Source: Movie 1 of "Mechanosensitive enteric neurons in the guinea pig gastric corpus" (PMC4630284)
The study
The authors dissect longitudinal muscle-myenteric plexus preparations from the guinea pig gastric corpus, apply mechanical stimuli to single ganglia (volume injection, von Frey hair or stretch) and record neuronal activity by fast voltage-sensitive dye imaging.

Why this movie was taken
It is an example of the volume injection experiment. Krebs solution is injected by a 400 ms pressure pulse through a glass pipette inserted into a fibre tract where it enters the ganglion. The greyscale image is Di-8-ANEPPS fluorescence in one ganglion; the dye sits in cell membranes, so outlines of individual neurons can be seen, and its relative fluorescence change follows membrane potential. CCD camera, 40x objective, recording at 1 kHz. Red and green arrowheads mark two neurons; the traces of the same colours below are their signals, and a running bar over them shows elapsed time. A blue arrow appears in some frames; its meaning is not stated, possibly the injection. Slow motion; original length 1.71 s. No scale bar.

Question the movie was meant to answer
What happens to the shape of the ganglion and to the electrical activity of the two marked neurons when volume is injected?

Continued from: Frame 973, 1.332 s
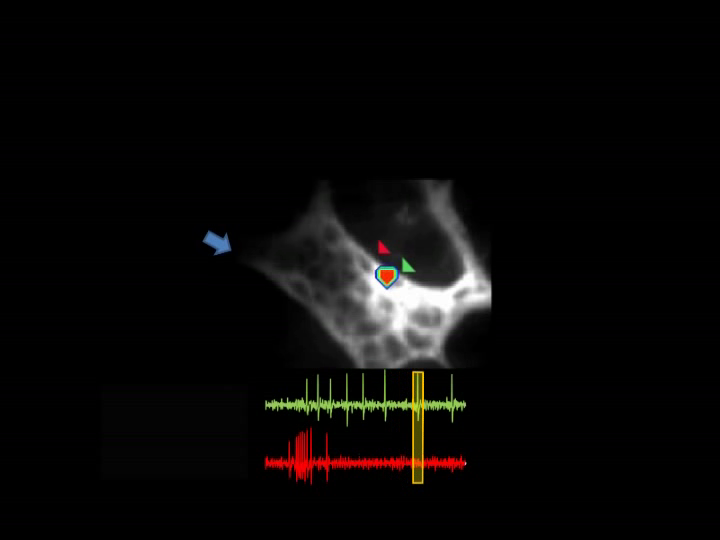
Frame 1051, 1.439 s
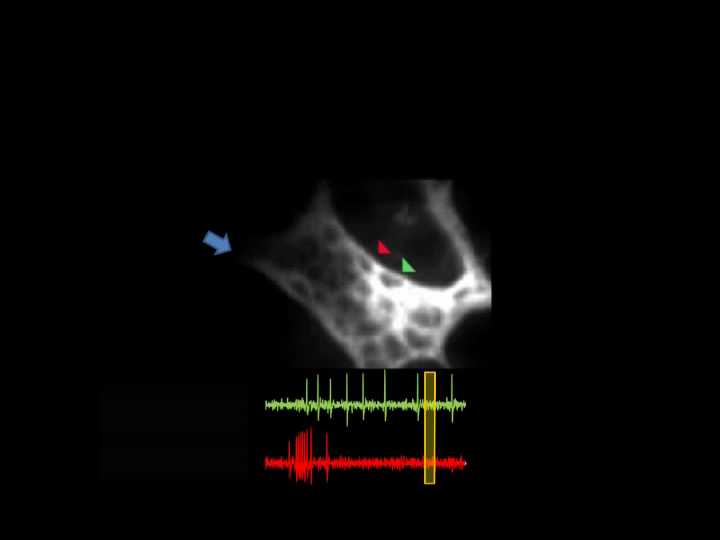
The second neuron falls silent again after its seventh action potential and begins another long recovery. Its voltage signal has vanished within a few milliseconds of the flare, as a brief spike requires, and its cell body reappears beside the gap.

About 105 ms have passed since that spike by the bar's centre, and the eighth lies roughly 190 ms ahead, so the neuron is only about a third of the way through its interval. Its membrane is presumably repolarized and being recharged slowly by a weak inward current, though the trace shows only baseline noise.

The burst-firing neuron stays silent. The picture of the ganglion is identical to that before the spike, but a held image would look the same, so it neither shows that firing leaves the cell's shape unchanged nor separates retained strain from lingering excitability.

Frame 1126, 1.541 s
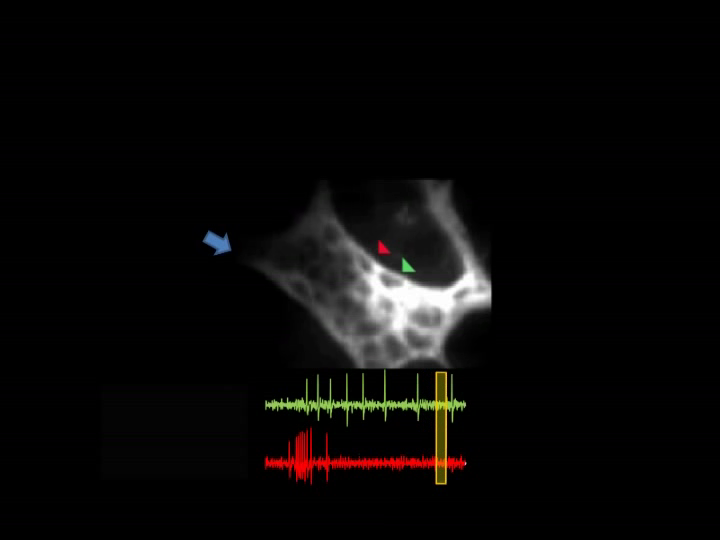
The second neuron is still silent, about two-thirds of the way from its seventh to its eighth spike. By the bar's centre, roughly 200 ms have passed since the seventh, and the eighth lies about 90 ms ahead. The trace under the bar shows only baseline noise and no voltage flare appears over the cell, so it is presumably being recharged by a current too weak to resolve. A small bump precedes the eighth spike by about 40 ms, somewhat like the one I noted before the seventh. However, the two differ in timing and similar bumps occur elsewhere, so they give little support for a synaptic or mechanosensitive depolarization.

The burst-firing neuron remains silent, now for about a second since its last spike. The picture of the ganglion is still unchanged, so the second neuron's slow discharge cannot be related to any movement of the tissue at this stage.

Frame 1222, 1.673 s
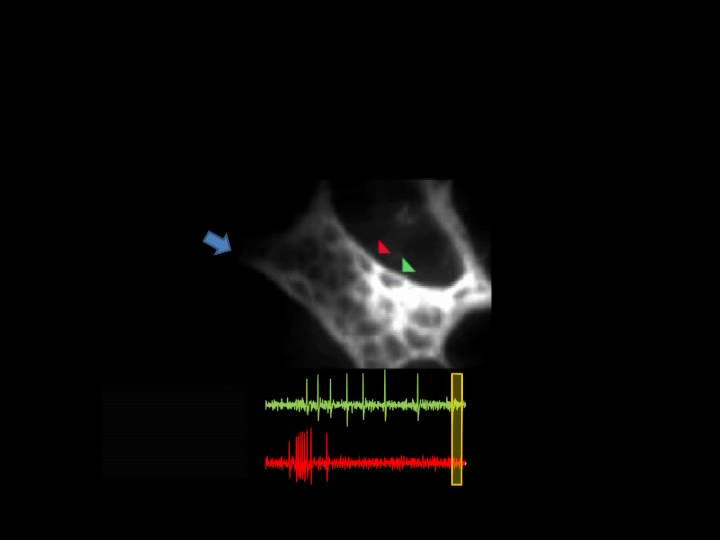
The second neuron fires its eighth and last recorded action potential, about 290 ms after the seventh, as its trace predicted. The voltage signal flares strongly over its cell body alone at 1.657 s and is gone within a few milliseconds. Two nearly equal intervals in a row, 280 and 290 ms, support a discharge levelling off near 3.5 per second rather than dying away, though the recording ends too soon to show whether it continues.

The burst-firing neuron has now been silent for about 1.1 s. Two adjacent neurons have thus answered one injection differently: one adapted rapidly, the other slowly with prolonged firing. Both patterns are known from other work, where gastric mechanosensitive neurons still responded with nicotinic synaptic transmission blocked (PMC12163214). Direct sensing is therefore likely, although these two cells were not tested that way here. Differences in mechanosensitive channels, whose identity is unknown (PMC4602087), or in potassium currents may explain the contrast, and unequal strain or synaptic input remains possible. Repeated injections during synaptic block would be a strong test.

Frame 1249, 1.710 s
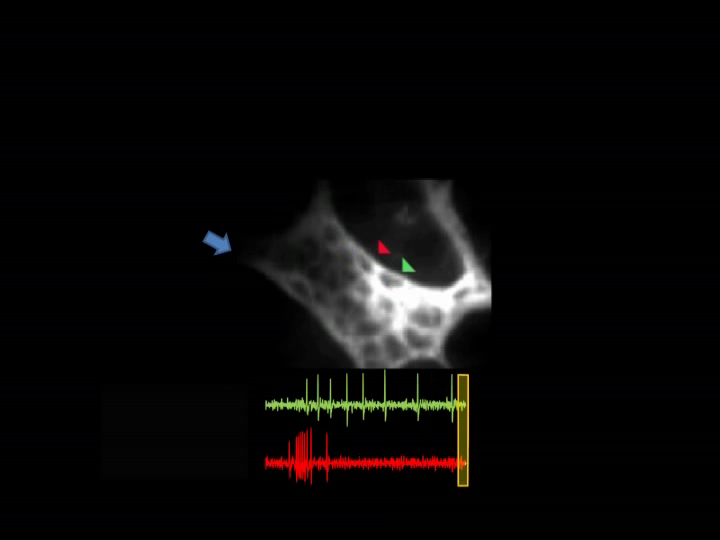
Both marked neurons are at rest as the recording ends. The second neuron has returned to baseline after its eighth spike, which now lies about 95 ms behind the bar's centre. That is only a third of its recent interval of nearly 290 ms, so this silence does not mean its discharge has stopped. The burst-firing neuron has stayed quiet for almost 1.2 s.

Compared with the start, the ganglion ends displaced: its injected half has shifted sideways and slightly towards the upper tract, the far tract lies closer across the gap, and the injected end is dimmer while the far half is brighter. Part of this is real movement or tilting, but the late picture is also narrower and higher in contrast, which could account for much of the sideways shift and dimming. As that picture is probably held, it does not show whether the ganglion recoiled.

The injection was therefore followed by two distinct responses, a rapidly adapting burst and a slow, sustained discharge. Direct mechanosensitivity is plausible but not proven for these cells; deforming isolated neurons, or blocking synapses, would test it.

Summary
Myenteric ganglia lie between stomach muscle layers that deform them, and other work shows that many enteric neurons respond directly to such strain, including gastric ones with nicotinic synapses blocked (PMC12163214). Here Di-8-ANEPPS reports membrane voltage in two adjacent neurons while Krebs solution enters their ganglion. Both were silent until after the arrow appeared (0.11 s). A disturbance then spread through the ganglion from the injected tract, reaching the first neuron at about 0.17 s, its neighbour at 0.21 s and the far end by 0.29 s. Times are approximate, because the bar and frame labels disagree by tens of milliseconds. By the trace, the first neuron fired a single spike at about 0.21 s, a burst near 60 per second from 0.27 to 0.39 s, and one last spike at about 0.53 s, then stayed silent. Its neighbour began at about 0.36 s and fired eight spikes, slowing from 10 to about 3.5 per second, the last near 1.6 s. Voltage flares over the cell bodies confirm many of these spikes. Mechanosensitive channels of unknown identity, with cell-specific adaptation, probably explain this, but synaptic input is not excluded.

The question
The electrical answer is clear: both neurons fired after the probable injection, one in a rapidly adapting burst (0.304 s), the other in a slower discharge lasting almost to the end (0.382 to 1.657 s by the labels). The change in shape is only partly answered. Between 0.14 and 0.29 s a front of brightening and shifted outlines crosses the ganglion from the injected end, and the two neurons fire in the order it reaches them, the first within about 25 ms, the second only after some 0.15 s or more. By the end the injected half has shifted, the gap looks narrower, the injected end is dimmer and the far half brighter. However, the movie fades from an early picture into a narrower, higher-contrast late one, so much of the narrowing and dimming may be display, and the front itself could owe something to how the movie was assembled. From 0.785 s the picture does not change at all and is probably held, so recoil cannot be judged. Causation is suggested by timing, not proven.

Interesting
Adjacent neurons adapt very differently. They may differ in mechanosensitive or potassium channels, or in local strain. The difference is clear here, its cause unknown. The second neuron's delay after the front passed suggests it needs more or longer strain, or a synaptic relay. Repeating injections in unprocessed recordings, tracking local strain and blocking synapses, then deforming isolated neurons, would separate these.

The second neuron probably keeps firing for about a second after the pulse. Retained fluid, a slowly inactivating current or lasting synaptic excitation could sustain it; the last is less likely in so far as slow synaptic potentials have not been recorded in the gastric corpus (PMC12163214). I am moderately sure it outlasts the pulse, whose timing is inferred from the arrow. Recording pipette pressure, withdrawing fluid during firing and blocking synapses would test this.

The burst-firing neuron's isolated last spike falls near the expected end of a 400 ms pulse. Other work suggests that rapidly adapting neurons react to changes in compression rather than to its absolute level (PMC4602087), so it could be an off response to falling pressure, or a chance late spike. Confidence is low: it is one spike with uncertain timing. Varying pulse length would show whether the spike follows pulse end.

